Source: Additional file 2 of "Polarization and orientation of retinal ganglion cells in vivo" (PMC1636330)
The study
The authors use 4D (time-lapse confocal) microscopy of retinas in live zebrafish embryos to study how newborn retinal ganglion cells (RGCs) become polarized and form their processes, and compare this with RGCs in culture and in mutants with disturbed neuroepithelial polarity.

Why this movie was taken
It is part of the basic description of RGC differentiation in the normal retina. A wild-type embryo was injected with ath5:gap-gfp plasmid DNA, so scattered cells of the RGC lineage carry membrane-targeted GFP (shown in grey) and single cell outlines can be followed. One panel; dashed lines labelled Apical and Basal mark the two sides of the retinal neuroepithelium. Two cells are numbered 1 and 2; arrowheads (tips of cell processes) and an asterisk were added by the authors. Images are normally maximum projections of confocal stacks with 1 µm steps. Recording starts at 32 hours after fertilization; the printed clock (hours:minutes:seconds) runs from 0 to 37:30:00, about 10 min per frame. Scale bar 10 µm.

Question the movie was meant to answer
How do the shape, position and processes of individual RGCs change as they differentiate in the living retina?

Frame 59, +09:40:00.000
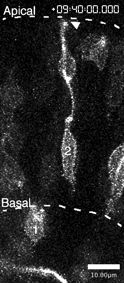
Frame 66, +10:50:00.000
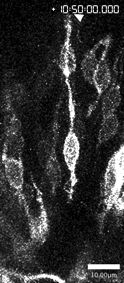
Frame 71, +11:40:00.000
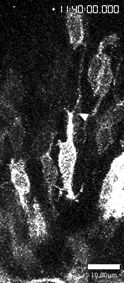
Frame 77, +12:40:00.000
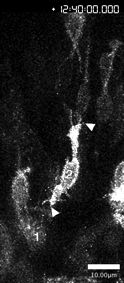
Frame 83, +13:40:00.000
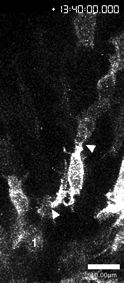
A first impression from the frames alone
Cell 2's companion moves apically and stays there for hours without a seen division: possible photoreceptor-type sister. Seen: a second soma lies against cell 2's apical process at 08:30, is higher by 09:30-10:50, and is near the apical surface by 11:40, just as cell 2 retracts. It trails a thin basal process at 12:40 that is not evident later, and a soma in that place remains until about 20:20 without a clear septum or two daughters in the sampled frames. The notes read this as a progenitor approaching mitosis, but a wait of about 8 h fits that poorly. Known from later work: ath5/atoh7 progenitors can divide asymmetrically into an RGC and a photoreceptor-lineage sister, and photoreceptor precursors move basally and then back apically. Inference: the two somata are sisters taking opposite routes, one releasing the apical surface and the other keeping it. Kinship and fate are not shown, and the long-lived apical soma could be a different cell.

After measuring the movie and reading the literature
Apical neighbour of a newborn retinal ganglion cell
While a newborn retinal ganglion cell lets go of the apical (outer) surface, a cell lying against it moves up to that surface and a cell stays there for hours; whether it is a sister, and what it becomes, cannot be told here, but a similar cell in a second movie rounds up and appears to divide, so a progenitor is likelier than a photoreceptor.

The decisive tests are missing: the movie is a projection with one membrane label, so same-cell identity in depth, common parentage and fate cannot be tested.

What is seen is simple. A newborn retinal ganglion cell keeps an arm to the apical surface and then retracts it. A second labelled soma lies on cell 2's arm from frame 47, jumps 13 um apically at frames 53-54, and is at the apical edge by 11:20, as cell 2 detaches and lies more basally. One apical object is then tracked without a gap to 18:20, and by eye to about 22:20. The jump may be a change of cell.

Is it waiting to divide, or settled? At 12:00-12:30 it shifts apically and widens, though its neighbours drift basally. That looks like a cell going into mitosis. But equally large widths occur later without mitosis, and no cleavage appears, whereas a neighbour visibly cleaves at frames 56-60. So division is neither shown nor excluded.

Other cells help. In Additional file 5 the companion of an RGC moves up, rounds for about 40 minutes at the Par3-marked surface and later resolves into two bodies: a dividing cell in 1 of 3 wild-type companions. Cell 1's apical neighbour shows no clear division in about 4 hours, which goes against a rule. In has mutants the authors annotate one sister making an axon and the other going apically to divide; Fig. 8 shows apical daughters that stay for hours.

Kinship is doubtful. A rounding at frames 35-38 precedes cell 2, but the round body left over seems to be a different soma from the later companion.

The source shows the companion uncoloured in Fig. 2b, with no comment in the legend; Figs 3, 4 and 6 do not discuss such cells. Lineage tracing in PMC3485567 reports that the other daughter of an RGC-generating division divides again in 80% of cases. The ordinary reading, an ath5-positive progenitor next to, or related to, the RGC, is therefore my choice at about 55%. A photoreceptor-type cell stays at about 20%, and as a proven sister of cell 2 far less. The cycle times fit neither reading neatly: from a parent at 05:50, 12:00 is early and 18:00 shows no division. The claim covers these three wild-type cells only and says nothing of cause.

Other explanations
(a) Postmitotic photoreceptor-type cell, sister or not (the first reader's idea): about 20%. For: long single apical residence of cell 2's and cell 1's companions without cleavage. Against: no marker; the file 5 companion behaves as a dividing cell.
(b) Another ath5-lineage neuron precursor (amacrine, horizontal or other): about 10%, not excluded; recurring basal threads would fit.
(c) Different cells joined by projection, at the 53/54 jump or later: about 15% as the main explanation. For: 13 um in one step. Against: no gap in frames 69-111.
Kinship, separate from fate: an apical rounding at frames 35-38 precedes cell 2 and leaves a round body beside it. But that body seems to become a faint soma at the right in frames 41-46, while the later companion already overlaps cell 2's soma at lower right. So the evidence does not favour the companion as the sister, and may go against it.

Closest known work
Nearest, opened: PMC3485567. Same: RGCs come mostly from asymmetric divisions whose other daughter usually (80%) divides again, and a sister can be almost any type. Different: lineage is traced there; the passages read do not describe the sister moving up along the retracting process. Left as new here: only the picture of close contact and opposite movement in a few selected cells, without lineage.
PMC7679139 (opened): asymmetric division one cycle earlier, Ath5+ and Ath5- sisters.
PMC1636330 (source, opened): has mutant a1/a2 pair.
PMC8356022 (search abstract only): mouse photoreceptor nuclei repeatedly move fast apically and slowly basally. The zebrafish photoreceptor migration paper recalled by the first reader was not found in my searches and is untested.

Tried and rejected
Two trackers lost the apical soma or cell 1's companion; a third worked for frames 69-111. Segmentation of a known neighbour mitosis was the positive control. Width as a mitosis test was rejected because it is as large in later frames without mitosis. Drift as the cause of the 12:00 apical shift was rejected: neighbours move the other way. Tracking back to a parent through frames 36-47 gave no decision. Counting in Additional files 3 and 6 was given up, too dense.

